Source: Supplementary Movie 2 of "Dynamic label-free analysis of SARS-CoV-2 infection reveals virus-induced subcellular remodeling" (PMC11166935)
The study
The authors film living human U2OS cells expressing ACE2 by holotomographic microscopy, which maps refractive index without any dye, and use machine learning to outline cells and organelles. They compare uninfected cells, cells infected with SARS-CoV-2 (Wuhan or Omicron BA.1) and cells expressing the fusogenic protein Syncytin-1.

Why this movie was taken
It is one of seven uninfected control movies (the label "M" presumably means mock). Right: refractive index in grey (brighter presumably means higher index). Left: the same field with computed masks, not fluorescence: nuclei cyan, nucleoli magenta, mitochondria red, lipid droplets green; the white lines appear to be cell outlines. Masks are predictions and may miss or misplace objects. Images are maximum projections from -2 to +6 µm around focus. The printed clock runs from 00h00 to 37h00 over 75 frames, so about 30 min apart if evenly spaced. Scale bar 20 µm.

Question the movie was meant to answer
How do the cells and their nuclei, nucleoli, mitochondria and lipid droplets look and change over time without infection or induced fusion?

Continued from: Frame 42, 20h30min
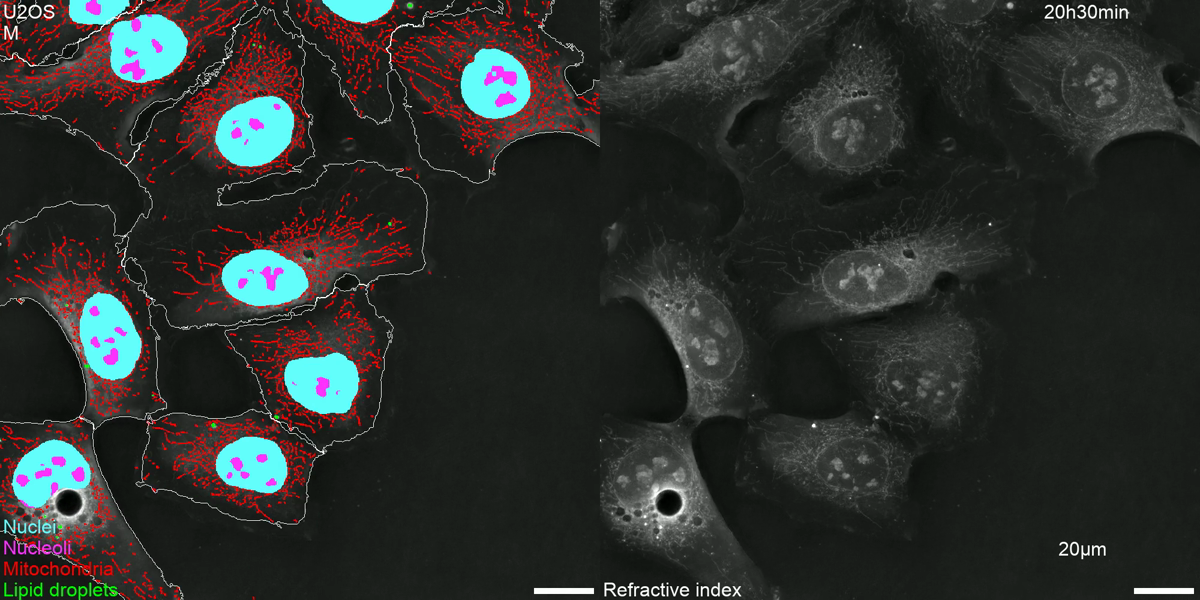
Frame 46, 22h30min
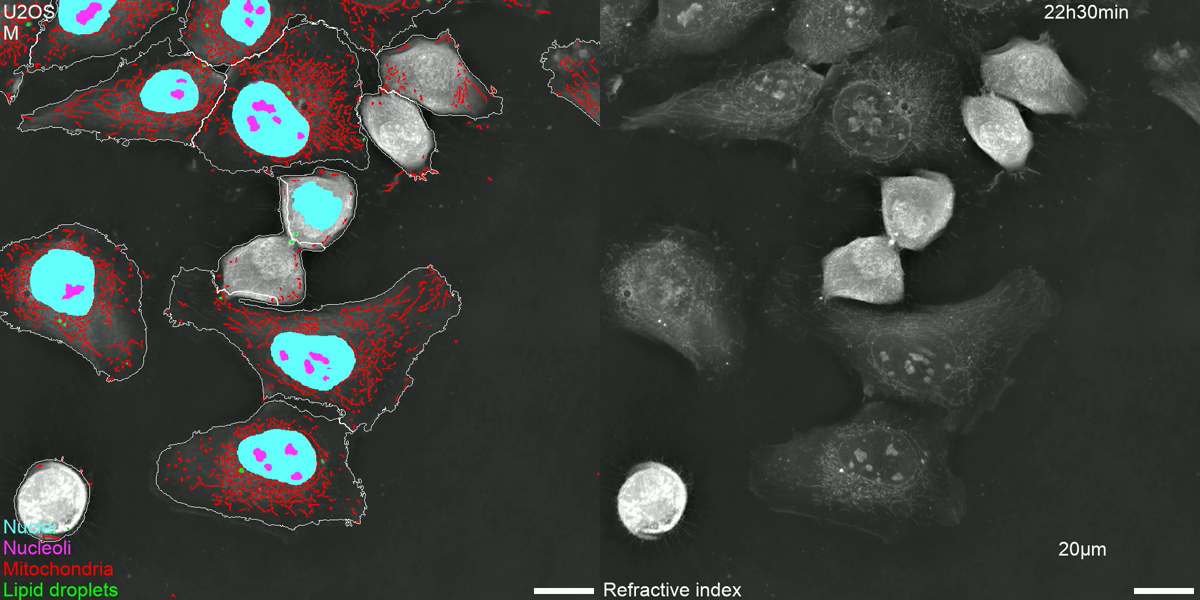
A burst of mitoses reshapes the group: three cells divide and a fourth rounds up, so clustered rounding can occur without infection. The upper-left cell is spread at 21h00, a dense ball at 21h30 with retraction fibres over the ground it left, and two daughters by 22h00. The right-hand and lower central cells are round at 22h00, with fine retraction fibres, and each is a daughter pair by 22h30. A narrow bridge still joins the lower central pair, and its lipid-masked specks probably mark the midbody. The upper-left and right-hand cells are probably the sisters born at 01h30, so they divide about 30 minutes apart after cycles of roughly 20 to 21 hours. Sisters often keep similar timing; in a leukaemia line their cycles differed by about 2 hours on average [PMC6303304]. The vacuole-bearing daughter is a sphere at 22h30, probably entering mitosis about 17.5 hours after its own birth. Its large cavity, present at 22h00, is no longer visible, through collapse or hidden by dense cytoplasm.

One upper-left daughter overlaps a neighbour's nucleus at 22h00 but is a separate cell with nucleoli by 22h30, so that was overlap rather than fusion. The 18h00 daughters part at 21h00, suggesting completed abscission, then touch again as the upper one spreads into vacated space.

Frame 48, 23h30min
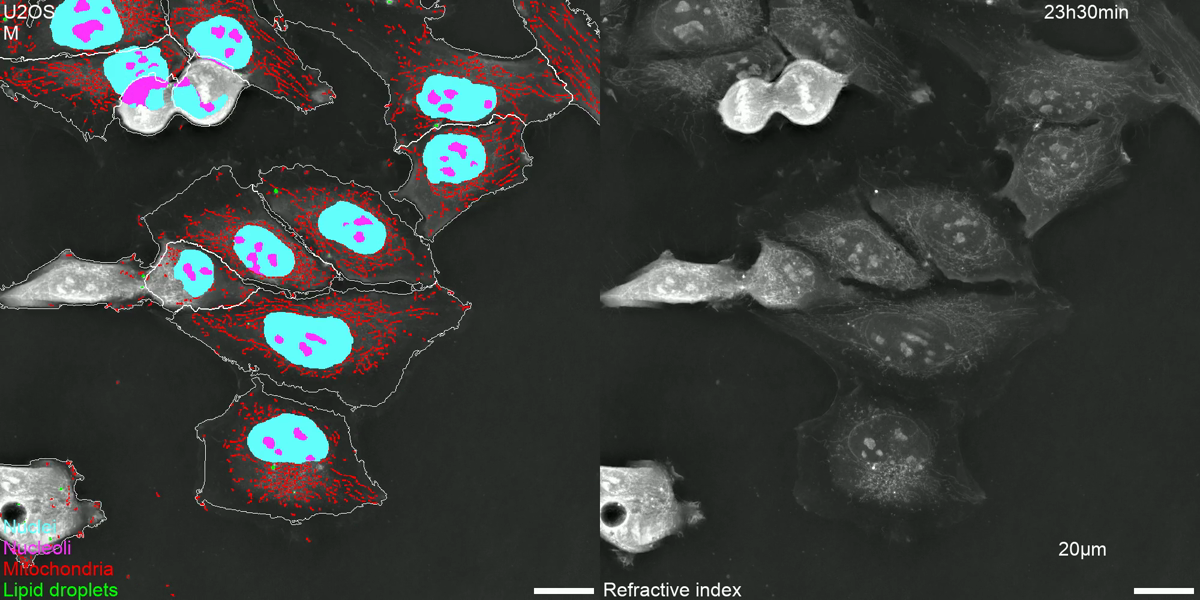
The mitotic burst continues: three more cells divide within the hour, including the vacuole-bearing daughter, which confirms that its rounding was mitotic. By 23h00 it is two round cells. Its spread neighbour has also become a round pair; at 22h30 that cell was still flat, but its nuclear rim and nucleoli had blurred, so it was probably already in prophase and rounded, segregated and cleaved within 30 minutes. The large upper central cell still has nucleoli at 23h00, yet a dense dumbbell, probably that cell, is pinching apart by 23h30 with two chromosome plates. It lies over neighbours' nuclei, so the mixed nuclear masks there reflect overlap, not fusion.

The neighbour's daughters elongate by 23h30, still joined by a narrow bridge, and one reaches the central group with a nucleus and nucleoli. The vacuole-bearing cell's visible daughter respreads with a round cavity, so its vacuole probably persisted unseen or quickly re-formed.

The right-hand and lower central pairs flatten by 23h00, with nucleoli and spread mitochondria, then rearrange; borders persist. If the neighbour is the vacuole-bearing cell's returned sister, a second sister pair has divided together. Shared ancestry could then explain part of the burst, but the other two cells can't be linked to any division in the movie.

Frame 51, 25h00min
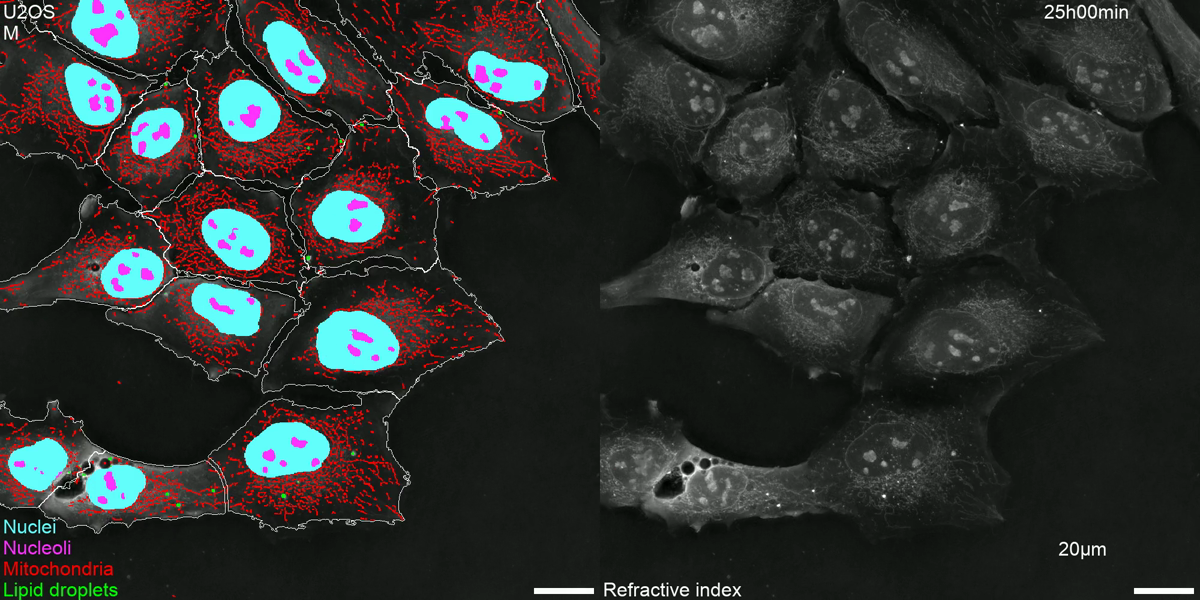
The mitotic burst ends as its last visible daughters spread into interphase, and no cell is rounded at 25h00. The upper central cell's daughters recover unequally: by 24h00 one is flat with a nucleus and nucleoli while its sister is still dense, but both are flat half an hour later. They fill the space above the central cells, so division and respreading close the upper layer into a near-continuous sheet, with borders still distinct.

The vacuole-bearing cell advances and meets the lowest cell by 25h00. Its cavity enlarges at 24h30, then becomes irregular as smaller vacuoles gather beside it. Two nuclei flank this cavity from 24h00 without a clear border, although the mask later draws one. They are probably sisters pressed together, but failed cytokinesis can't be excluded; both arose after this cell's division, so fusion needn't be invoked.

Bright specks along several borders, masked as lipid, may be midbody remnants; lipid remains scarce overall.

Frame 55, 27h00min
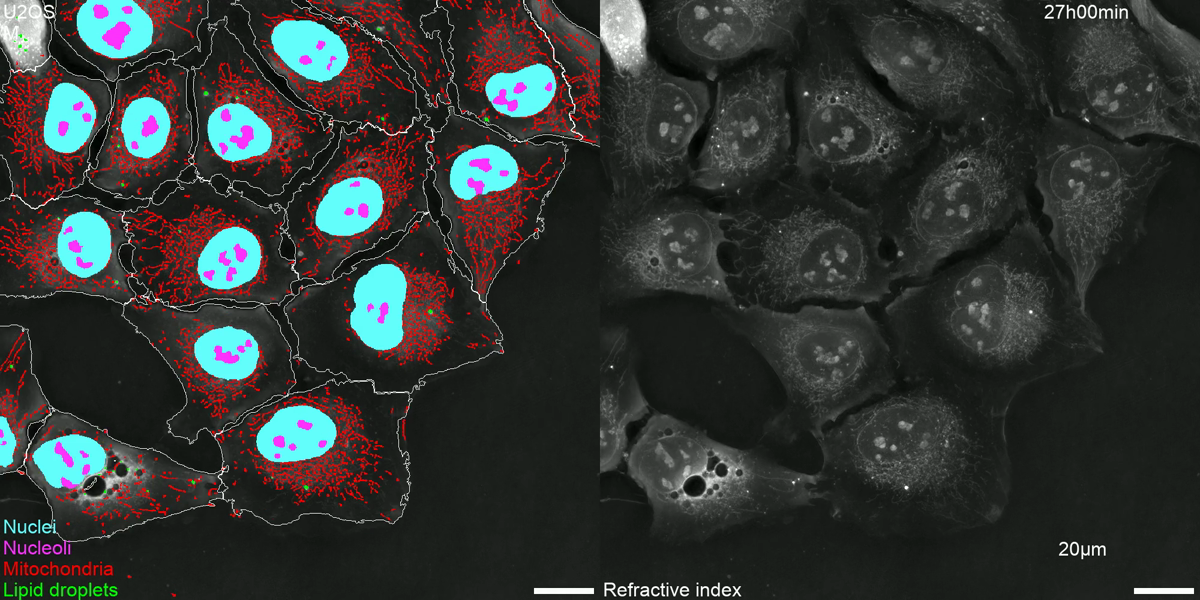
The sheet loosens and rearranges as cells pull on and release one another, with no visible division or fusion. The lower central cell, one of the neighbour's daughters cleaved at 23h00, stretches downward by 26h00, contracts into a compact, denser shape at 26h30, then opens a lamella toward the lowest cell by 27h00. Its sister, which carries small vacuoles, likewise contracts and respreads within an hour, probably through actomyosin contraction followed by renewed protrusion. The upper-right cell turns downward, its mitochondria streaming into a pointed end.

The two nuclei flanking the large cavity move apart, and by 27h00 they lie in distinct cells. That argues against the failed cytokinesis I left open. The cavity gives way to smaller vacuoles by 26h00, then one dominates again; new small vacuoles gather in two upper cells, so they aren't confined to one cell.

In the cell now at the right of the sheet, the upper daughter of the 18h00 division, a bar-shaped nucleolus swings as mitochondria gather on one side, suggesting nuclear rotation. A dense cell appears at the upper-left edge: mitotic, contracted or dying can't yet be told.

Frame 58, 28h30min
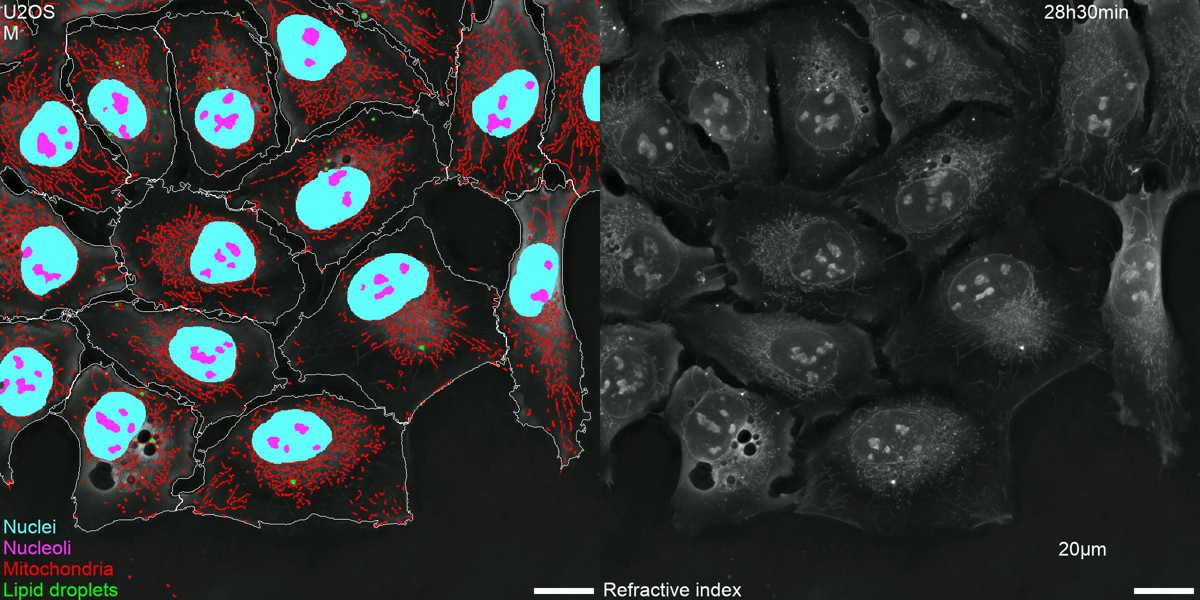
The cells close the gap in the middle of the group by crawling into it. The lower central cell opens a lamella toward the edge cell, which moves in with its nucleus, while the vacuole-bearing cell pushes up between them by 28h00. Its tip has pulled back by 28h30, but the lower central cell has elongated across the space, mitochondria trailing into its new front. Borders persist, with no visible mitosis or fusion.

The upper-right cell crawls down off the sheet. Its nucleus moves about 40 µm, over half of that after 28h00, while its rear stays attached. Its narrow, denser body probably reflects tension and greater thickness; nucleoli remain, so it isn't mitotic.

The right-hand cell's nucleus and adjacent mitochondria turn the same way, supporting nuclear rotation. The largest cavity swells by 28h00, then becomes angular and sits apart from the smaller vacuoles, as the cell flattens. The dense edge cell is gone from view by 28h00; a flatter cell there at 27h30 suggests respreading rather than death.

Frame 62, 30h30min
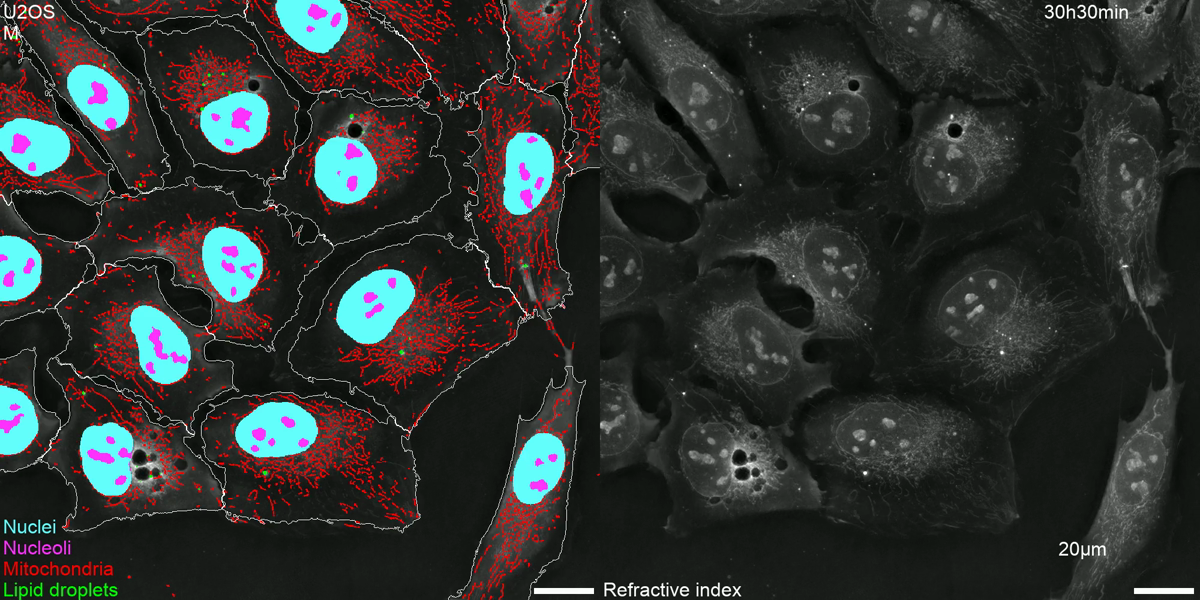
The upper-right cell completes most of its descent by pulling its body forward while its rear stays attached. Its nucleus moves about 60 µm in two hours, slowing around 29h30 but then continuing. The front spreads by 30h00, and the broad rear narrows to a stalk, then by 30h30 to a strand joined to the cell it left. Slow rear release probably limits its crawling; the strand isn't evidence of fusion, since each nucleus stays in its own cell.

The upper central and right-hand cells spread toward each other, narrowing the space that it vacated. In the right-hand cell, mitochondria expand from a compact cluster at 29h00 into long radial threads, probably along microtubules. Conversely, a gap with dense, curved edges opens between the two central cells by 30h30, suggesting contraction and local detachment.

The vacuole-bearing cell's separate cavity shrinks as another enlarges beside the nucleus, then several share the space. An upper central cell's vacuole also swells after 30h00, against a now-rounder nucleus. No mitosis is visible.

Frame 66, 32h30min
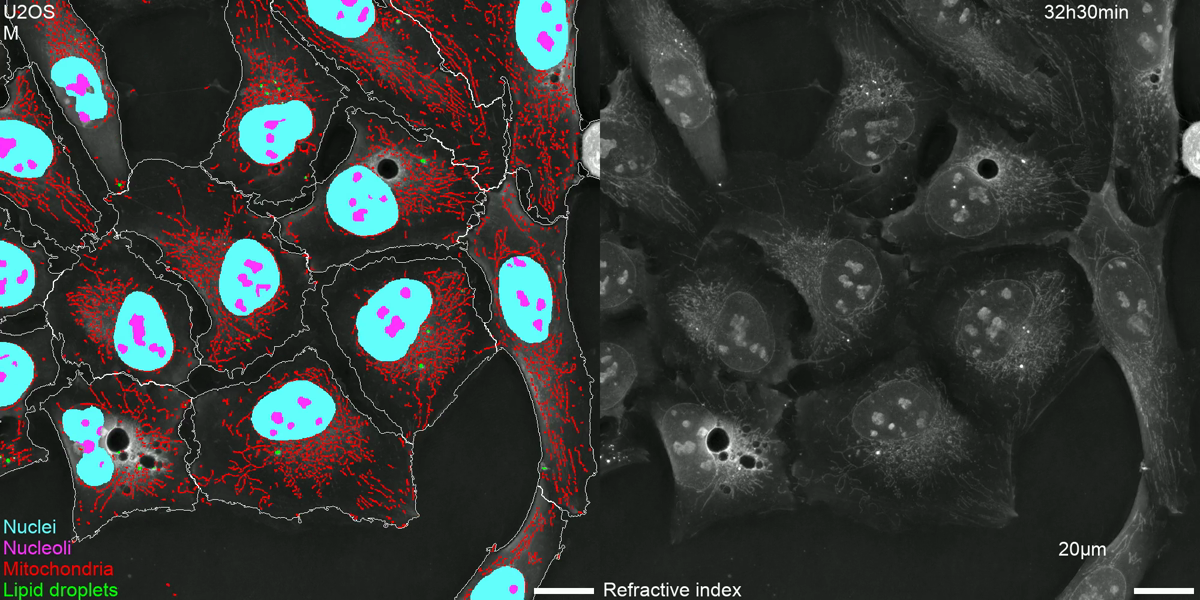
Two neighbouring cells, probably the right-hand daughters of 22h30, now travel in tandem down the right side of the group. As the descended cell moves on, mostly before 31h30, the cell above extends a long, mitochondria-filled process where the thin strand lay; its nucleus follows by about 40 µm. Tension through their contact may draw it along, but active protrusion alone could also do this. A border separates the two and shifts downward, again arguing against fusion.

The gap within the central pair changes shape but doesn't close: it breaks into separate holes between contact points by 31h30, then merges into a narrower crescent by 32h30, still at background level. Contacts are therefore remade and lost along one border. Above it, another space widens as the upper-left cell narrows and becomes denser, probably through contraction.

The upper central cell nearest the right-hand cell sends mitochondria into its side facing the travelling cell by 31h30, while its single vacuole enlarges. The vacuole-bearing cell's cavity grows and presses on the nucleus; its split nuclear mask probably reflects indentation, not two nuclei. A dense, rounded cell appears at the right edge at 32h30, perhaps mitotic, but too little is in view to exclude death.

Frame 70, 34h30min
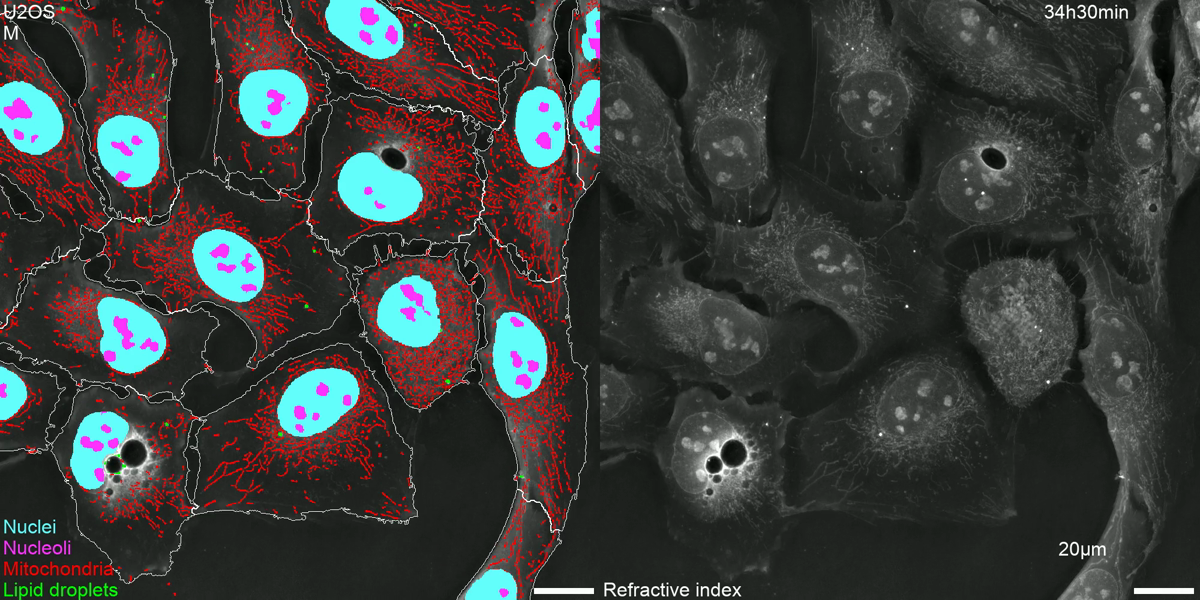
The right-hand cell abruptly pulls in and thickens between 34h00 and 34h30, leaving fine retraction fibres to its upper neighbour. It is spread with clear nucleoli at 34h00, but by 34h30 its dense, grainy cytoplasm hides the nucleus. This may be early mitotic rounding, driven by adhesion loss and cortical tension. The mask still predicts nucleoli, however, so interphase contraction remains possible.

The rounded edge cell probably survives: a flatter, nucleolus-bearing cell takes its place by 33h00. Two nuclei there at 34h30 would fit a division, but too little is in view. The upper-left cell respreads by 33h30, its nucleus rounding and advancing, so its contraction was reversible. The central pair's gap narrows at 33h00, then opens wide by 33h30; as the cells shift, the upper one curves around a remaining hole.

The vacuole-bearing cell's nuclear mask becomes single beside two cavities, supporting indentation. The upper central cell's nucleus similarly curves around its vacuole. The tandem pair continues downward, and borders persist without visible fusion.

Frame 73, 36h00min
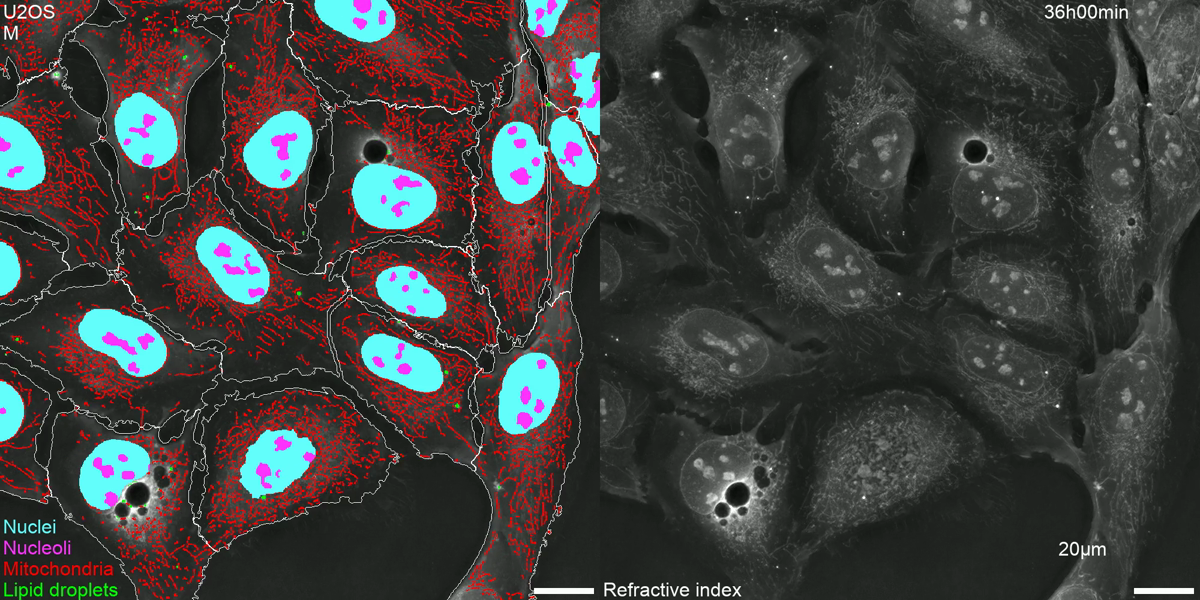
The right-hand cell divides, settling the question left at 34h30: its grainy contraction was mitotic rounding. By 35h00 two dense, angular daughters face each other without masked nuclei or nucleoli, and by 35h30 both are flat, with oval nuclei, several small nucleoli and mitochondria extending outward. The nucleoli predicted at 34h30 were therefore poor evidence against mitosis. This mother was itself the upper daughter of the lobed-nucleus cell, born at 18h00, so one generation took about 17 hours. Specks beside the new daughters' shared border at 35h30, masked as lipid, may mark a midbody, so abscission is uncertain.

The lowest cell, the other 18h00 daughter, is still spread at 35h30 but now pulls in and turns grainy, hiding its nucleus. This matches its sister before division, so it is probably entering mitosis, although interphase contraction remains possible.

The upper cell of the central pair closes the remaining hole by 35h00, then sends long mitochondria toward the newborn daughters. The upper-left cell narrows and thickens at 35h00, then respreads. The vacuole-bearing cell gains several cavities beside its main one, while the other vacuole becomes rounder and separates from its nucleus. No fusion is visible.

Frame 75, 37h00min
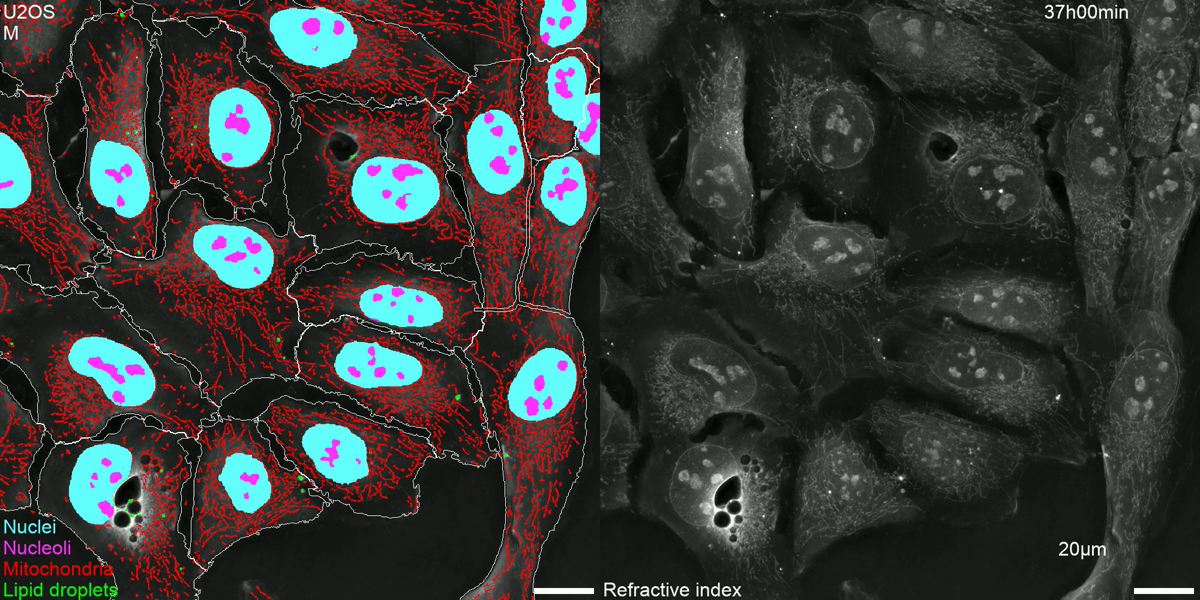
The lowest cell divides, confirming that its grainy contraction at 36h00 was entry into mitosis. By 36h30 two dense, angular daughters meet at a narrow bridge, without masked nuclei or nucleoli; by 37h00 both have flattened, with nuclei, several nucleoli and mitochondria reaching outward. The two daughters of the lobed-nucleus cell have therefore both divided again, about 17 and 18.5 hours after their birth, so its irregular nucleus left them able to proliferate. Specks near the new shared border, masked as lipid, may again mark a midbody, so abscission is uncertain.

The upper cell of the central pair draws its upper edge into a dense, concave rim after 36h30, probably through actomyosin contraction, and extends long mitochondria toward the newborn pair. The upper-left cell narrows while its nucleus moves about 20 µm down. The upper central cell's round vacuole becomes irregular, and the vacuole-bearing cell's main cavity lengthens against its nucleus.

Without virus or fusogen, these cells therefore kept dividing, crawling and remodelling vacuoles for 37 hours. Nucleoli returned after observed divisions, lipid droplets stayed scarce, and no fusion was visible.

